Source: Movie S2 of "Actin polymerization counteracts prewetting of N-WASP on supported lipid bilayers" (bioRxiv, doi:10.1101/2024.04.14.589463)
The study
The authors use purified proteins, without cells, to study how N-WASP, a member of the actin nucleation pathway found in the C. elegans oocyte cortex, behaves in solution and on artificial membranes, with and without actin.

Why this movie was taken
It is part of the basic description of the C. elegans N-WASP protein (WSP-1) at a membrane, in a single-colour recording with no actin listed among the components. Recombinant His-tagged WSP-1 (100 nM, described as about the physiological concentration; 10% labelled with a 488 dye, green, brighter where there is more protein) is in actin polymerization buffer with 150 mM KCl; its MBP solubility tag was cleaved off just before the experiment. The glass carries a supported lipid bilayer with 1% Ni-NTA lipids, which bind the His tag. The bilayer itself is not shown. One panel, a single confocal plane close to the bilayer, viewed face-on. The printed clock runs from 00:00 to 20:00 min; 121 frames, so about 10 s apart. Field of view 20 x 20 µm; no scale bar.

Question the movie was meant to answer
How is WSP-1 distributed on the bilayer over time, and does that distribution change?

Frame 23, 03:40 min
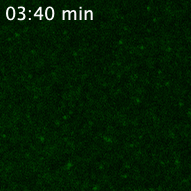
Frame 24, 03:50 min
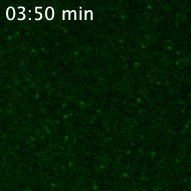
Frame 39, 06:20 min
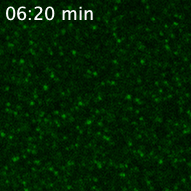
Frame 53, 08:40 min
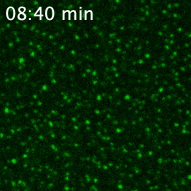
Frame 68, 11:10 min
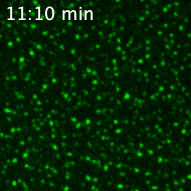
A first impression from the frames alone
Birth order does not predict final cluster size: founders stay modest while later-born clusters overtake them. Frames: two of the earliest clusters of this region, seen by 03:40-04:00, can be followed in place to 20:00 but end as middling spots. Several of the brightest final clusters here are absent at 04:30. One appears only as a loose dim patch around 06:10-06:20 and is among the brightest by 08:00. Another at the left edge is faint at 06:10 and strong by 08:00. Inference: if all WSP-1 clusters captured protein from a shared layer at similar rates, older ones should lead. Late winners suggest site-dependent capture (better lipid mobility, more Ni-NTA links, landing of preformed mass) or founders that become growth-limited. The brightest cluster of the whole field, which seems to be early, shows the rule is not universal.

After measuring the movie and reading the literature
First-formed protein clusters gain no size advantage
In one recording of the worm actin-regulating protein WSP-1 condensing on an artificial membrane, clusters seen in the first four to five minutes ended no larger than those appearing a few minutes later, and 14 of the 41 early clusters that could be followed steadily hardly grew at all.

This result stands on one field of one movie; no second WSP-1 bilayer recording starts before spots appear, and the human protein does not clearly repeat it.

WSP-1 first coats the bilayer evenly, then breaks into spots from about 3.5 minutes. The first reader suggested that the earliest spots do not become the largest. Of 311 final clusters traced back, those born after about nine minutes stay small, giving an overall age correlation (rho -0.35). Among the 215 born in the first seven and a half minutes there is none (rho 0.05). Simulated movies show that an age rule would have been seen. Late winners were not faint founders: 35 of 36 sites had under half the founder signal at four minutes. Still, 12 of the 35 brightest clusters are founders, including the brightest.

Early spots move and back-tracing can pick a wrong neighbour, so I repeated the test with drift-corrected forward tracking. Forty-one founders ended at a median of 1032 and 15 newcomers at 1610 (p=0.009). Fourteen of 41 founders barely grew, against 1 of 15 newcomers (p=0.047). The other 27 founders ended level with newcomers. Tracking selection did not produce this gap in any of 14 null movies, although those were sparser. The gap loses significance under stricter exclusion and other windows. The safe claim is that founders gain no lasting advantage, not that newcomers win.

What is seen: early spot signal predicts nothing about final size until about 6.5 minutes, after which rank becomes fixed. Protein near a late winner at six minutes is under a fifth of the final amount, so fusion of its close neighbours cannot supply it. Free area has a weak effect (rho 0.27). What is untested: why some founders do not grow. Preformed oligomers or pinning before the layer reaches threshold is my inference; competition, bleaching or ripening may contribute.

The paper uses this movie to show fusion. Its matching figures (Fig. 1, 2, S3, S7-S9) give population curves, pooled sizes and FRAP by distance; none orders clusters by birth time. The nearest paper opened, on oocyte condensates, already shows that growth follows internal composition and not time of appearance. Surface-island theory makes size depend on capture, while slow-injection coagulation favours old clusters. What is left as new is the actin-free case and the non-growing founders. FRAP of early dim spots, or spinning out oligomers just before loading, would decide.

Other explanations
1. Local supply / capture zone. For: flux against Voronoi area rho 0.27 (n=256, p=2e-5), 0.28 for births before frame 45. Against: weak; neighbour sizes uncorrelated (-0.04, null -0.16 to 0.15); non-growing and growing founders equally crowded at frame 45 (2.6 vs 2.7). By frame 120 non-growing ones have somewhat more neighbours (3.0 vs 2.1) and neighbour signal (61 vs 33), which favours competition and was not tested for significance. Contributes; sole cause 0.18.

2. Fusion makes late winners. For: patch at frames 37-39 condenses from about two blobs; the paper shows fusion. Against: 36 late and 21 founder winners have equal neighbours at frame 38 (2.06 vs 2.00); flux within 0.84 µm then is 784, against 4200 at the end; largest 4-frame rise is 0.26 vs 0.27 of final. Clusters arriving from farther away are not excluded. Main cause 0.1.

3. Tracking, detection or selection artefact. For: only 62-66% of early spots re-found within 1.5 px (chance 3-5%); some chains false, e.g. (147,54) before frame 40; 19 of 60 strict founder seeds lost; sensitivity to windows. Against: positive and null simulations and visibly persistent dim founders (6 of 6 displayed). Probability 0.12.

4. Ripening or bleaching. For: non-growing founders fall from 493 to 289 as the layer dims. Against: growing founders with slightly higher start (427 vs 353) rise threefold to fourfold under the same light. Probability 0.1.

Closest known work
Nearest: PMC9477739 (opened). It tracks 36,930 WSP-1/actin condensates in oocytes; they form at different times, follow similar trajectories, and growth is set by internal composition. Same: birth time does not set growth. Differs: cells, actin, about 10 s lifetimes. Left as new: an actin-free bilayer case where age does not order final size, with 14 of 41 early clusters non-growing.

PMC11648614 (opened): published source paper; population kinetics only.

PMC10104779 (opened): slow injection relative to merging biases mergers to older spheres, an old-first advantage not seen here.

PMC11901985 (opened): surface islands; capture depends on size and Voronoi zones. Same framework; not protein, no non-growing class.

PMC8302766, PMC9361016 and PMC4238058 were seen only as search abstracts.

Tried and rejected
'Final intensity correlates with age' (rho -0.35): due to very late births and detection bias. Fusion of local neighbours as the general cause. Regional patchiness. Early crowding as the cause of non-growing founders: no difference at frame 45. Appearance speed: 3.5 vs 3.0 frames, not distinguishable. Selection by strict tracking: not reproduced in 14 null movies. Back-traced founder chains alone: error-prone before frame 40, so repeated by forward tracking. A position match without drift correction (52 founders, 13 newcomers, medians 237 and 0) is not used: the field shift breaks it. Equal-age comparison (939 vs 1619, p=0.013) is not used as proof because clock time differs.

